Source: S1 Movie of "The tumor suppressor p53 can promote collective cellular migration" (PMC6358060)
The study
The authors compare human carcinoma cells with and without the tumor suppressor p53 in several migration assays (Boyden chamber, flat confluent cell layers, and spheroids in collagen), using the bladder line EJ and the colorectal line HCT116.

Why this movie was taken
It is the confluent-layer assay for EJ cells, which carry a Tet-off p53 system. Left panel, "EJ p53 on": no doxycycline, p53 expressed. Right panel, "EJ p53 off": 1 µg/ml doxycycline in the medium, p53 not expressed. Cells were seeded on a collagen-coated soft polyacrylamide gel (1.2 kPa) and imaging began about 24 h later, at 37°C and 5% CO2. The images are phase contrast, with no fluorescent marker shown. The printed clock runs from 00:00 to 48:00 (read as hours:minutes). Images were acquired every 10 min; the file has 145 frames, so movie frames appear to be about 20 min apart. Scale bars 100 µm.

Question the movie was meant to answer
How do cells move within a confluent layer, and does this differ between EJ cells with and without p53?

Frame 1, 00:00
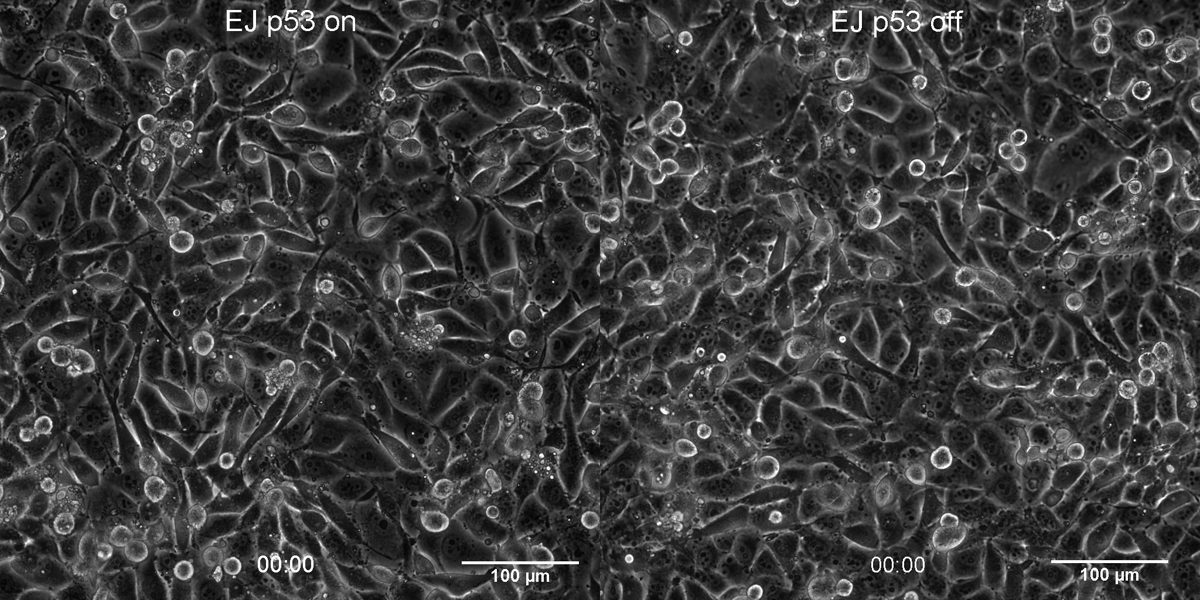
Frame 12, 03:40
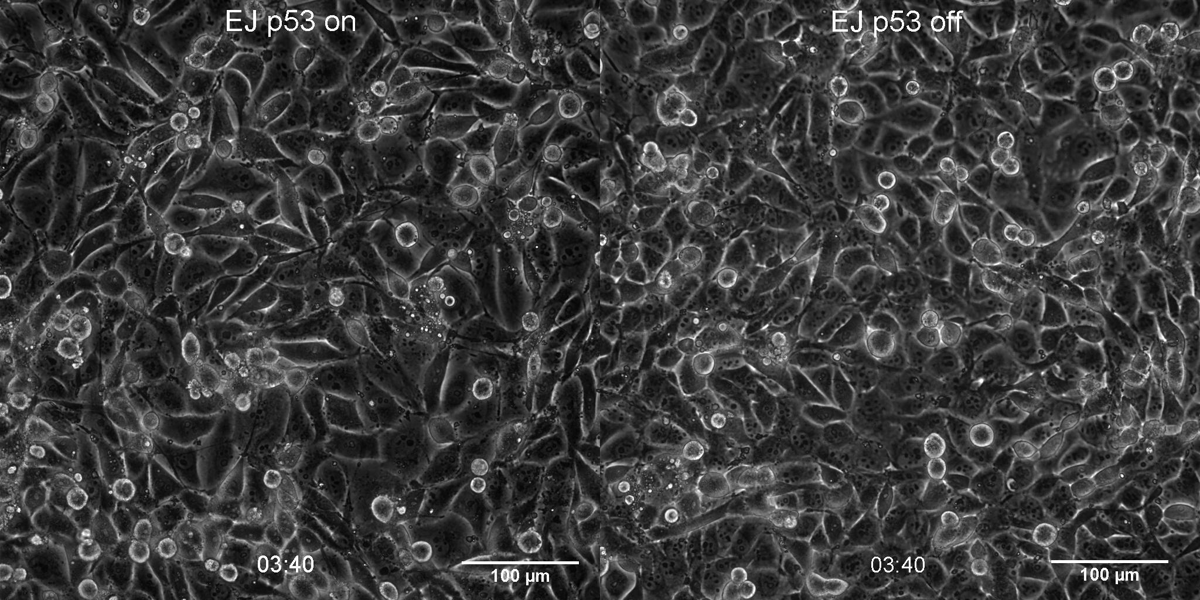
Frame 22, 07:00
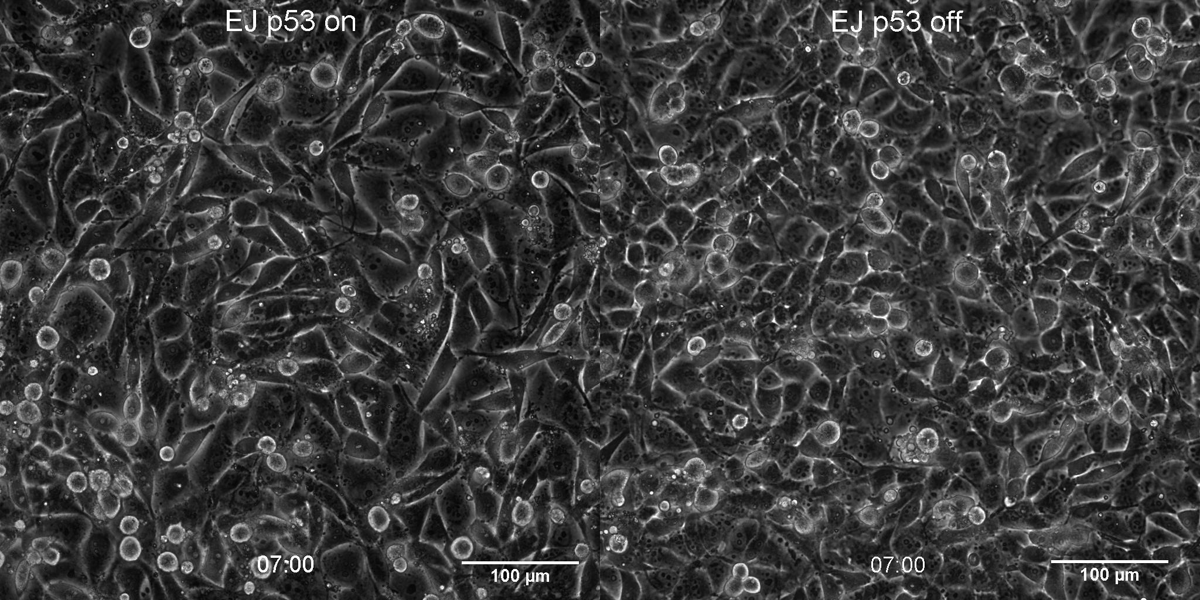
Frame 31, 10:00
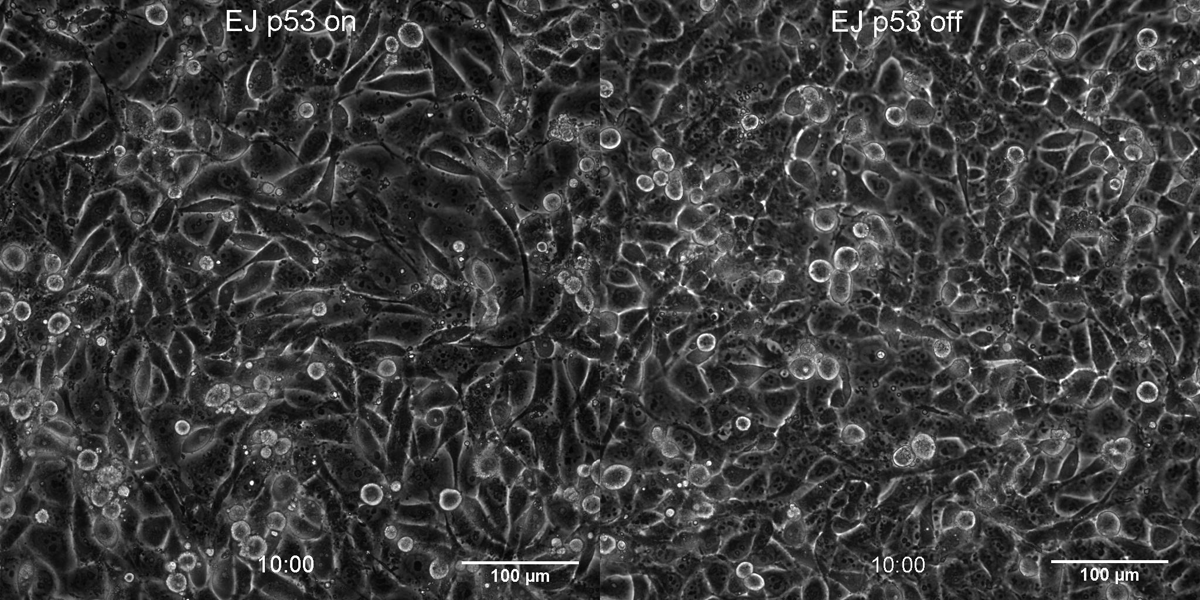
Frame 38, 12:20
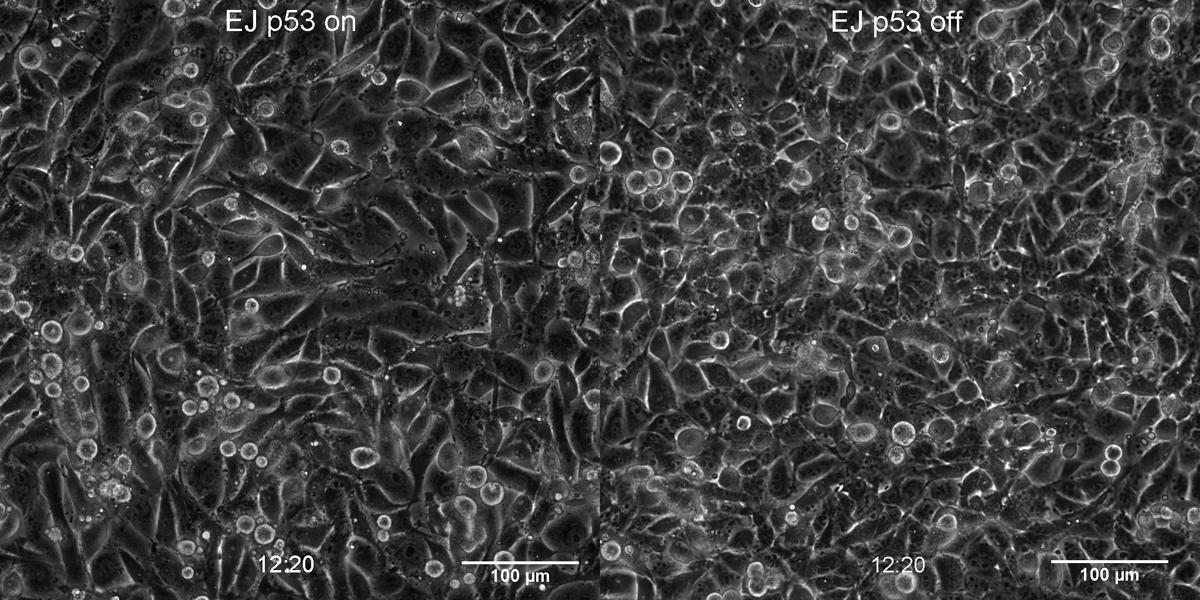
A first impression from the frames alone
Cells with p53 speed up over two days while their crowding barely changes. Confluent layers usually slow as they mature, and the p53-off layer does (local speed about 4 to 2 µm/h in the notes). The p53-expressing layer instead goes from about 6 to 8-10 µm/h, although the number of cell-sized domains hardly changes. Crowding could explain one layer slowing but not the other accelerating. Guesses include continuing loss of cell-cell adhesion, rising contractility or spreading as p53 targets accumulate, secreted factors from arrested cells, or space freed when cells round up and leave the sheet. The gap of about 1.6-fold at the start, with only about 15% density difference, also hints at an effect beyond crowding.

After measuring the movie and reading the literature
Cancer cells with p53 speed up, then plateau
In the one field available, a crowded layer of bladder cancer cells making p53 moved roughly a quarter to a half faster after a day than at the start and then levelled off, while the layer without p53 slowed to a little over half its starting speed; what causes the rise was not tested.

This rests on one field per condition, and the only comparable second movie, HCT116, shows no rise with p53 (0 of 1). The cause was not tested.

Confluent layers usually slow as they fill up, and the EJ layer without p53 does: local speed falls from about 3.8 to 2.1 µm/h while its cells pack, in 9 of 9 sub-regions. The p53-expressing layer at first does the opposite. Median local speed climbs from about 5.8 to 9 µm/h by 20-36 h, then settles near 7.5-8: 1.47-fold the first 8 h at 24-36 h and 1.28-fold at the end, with 9 of 9 sub-regions faster than at their start but 8 of 9 below their peak. The first reader's numbers are about right; 'speeds up over two days' is not.

Round cells on top of this layer roughly double, but windows without them give the same curve, optical flow agrees, and synthetic shifts are recovered equally well early and late. The strictest test is less emphatic. Following nucleolus-like spots for an hour with drift removed, net displacement is 1.12 to 1.34 times its start; three of five intervals reach 1.0, the last two do not, and 5-8 of 9 sub-regions exceed their start. Fewer than half of tracks survive, and these measures do not show the same late decline. I take the gain in attached cells as modest, perhaps 10-40%. The slowing without p53 is unambiguous in the same test (0.50-fold).

'Crowding barely changes' is roughly right: outside round cells, domain density falls about 3-7%, while p53-off rises 7-16%. Thinning could contribute, since speed in non-dividing MDCK sheets depends on cell size. Local speed shows no relation to local density, but that null has no positive control. The initial gap persists at matched local domain density.

The best reading is a layer still spreading and building traction in its first imaged day while, unlike its partner, not packing. The paper shows higher average traction, basal actin and cryptic lamellipodia with p53, and EJ-p53 cells are known to arrest over days. Arrest here, and its link to the rise, are inference. E-cadherin loss is unlikely, being undetectable in both.

The nearest known result is the source paper's own averages; left as new is the time course in one field, where the on/off ratio grows from 1.7 to 4.1, mostly because p53-off slows. Nuclear tracking in replicate dishes with division blocked in both arms would decide it.

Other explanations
1. Spreading and settling still under way 24 h after seeding, independent of p53, visible because this layer does not fill up (about 25%). For: the rise is early and saturates. Against: p53-off never rises; but its packing could hide it. Not separable here.
2. Space freed by cell loss (about 12%). For: round cells double and domain density drops slightly; speed in non-dividing MDCK sheets depends on cell radius. Against: local speed is uncorrelated with local domain density (rho -0.09 to 0.03), and windows with and without round cells behave alike. That null has no positive control: density did not predict speed in p53-off either.
3. Measurement artefact, or a rise too small to count in attached cells (about 12%). For: match failures rise, and in the strictest track test several intervals reach 1.0. Against: masked, small-window, optical-flow and synthetic tests agree.
4. Field-specific chance, doxycycline or medium conditioning (about 6%). No doxycycline-only control or replicate; not testable.
E-cadherin loss is unlikely in EJ: undetectable with or without p53. Other cadherins were not tested.

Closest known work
PMC6358060 (source, opened) is nearest: p53 raises average speed, diffusion and traction in confluent EJ and HCT116. Left as new: only the time course in one EJ field.
PMC5990758 (opened, passages): MDCK strips with division blocked avoid jamming and move for a day or more; speed follows density/cell radius. Same: no packing, no slowing. Differs: directed expansion into free space, mitomycin, no p53 variable.
PMC2864751 (opened, passages): EJ-p53 cells arrest and senesce over days after tetracycline withdrawal; no motility in those passages.
PMC5595696 (opened, passages): p53 delivered to EJ changes morphology and gives senescence within 6 days; no EJ motility in the passages found.
PMC13702368 (opened, passages): overexpressed PAI-1, a p53 target, gives sparser, more spread, more motile renal cells in scratch assays; no p53 switch or time course.

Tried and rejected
Raw frame differences: contrast changes make them unusable as speed. 40 and 60 min block matching: inflated by false matches in p53-on; replaced by checked 1 h tracks. Autocorrelation width as cell size: insensitive in p53-on. Local speed-density correlation: flat in both panels, no positive control. Velocity correlation length: unchanged over time and similar in both EJ panels, so no evidence of larger moving groups. Jump at p53-off frames 63-64: taken as a brief whole-field shift and removed by drift subtraction.

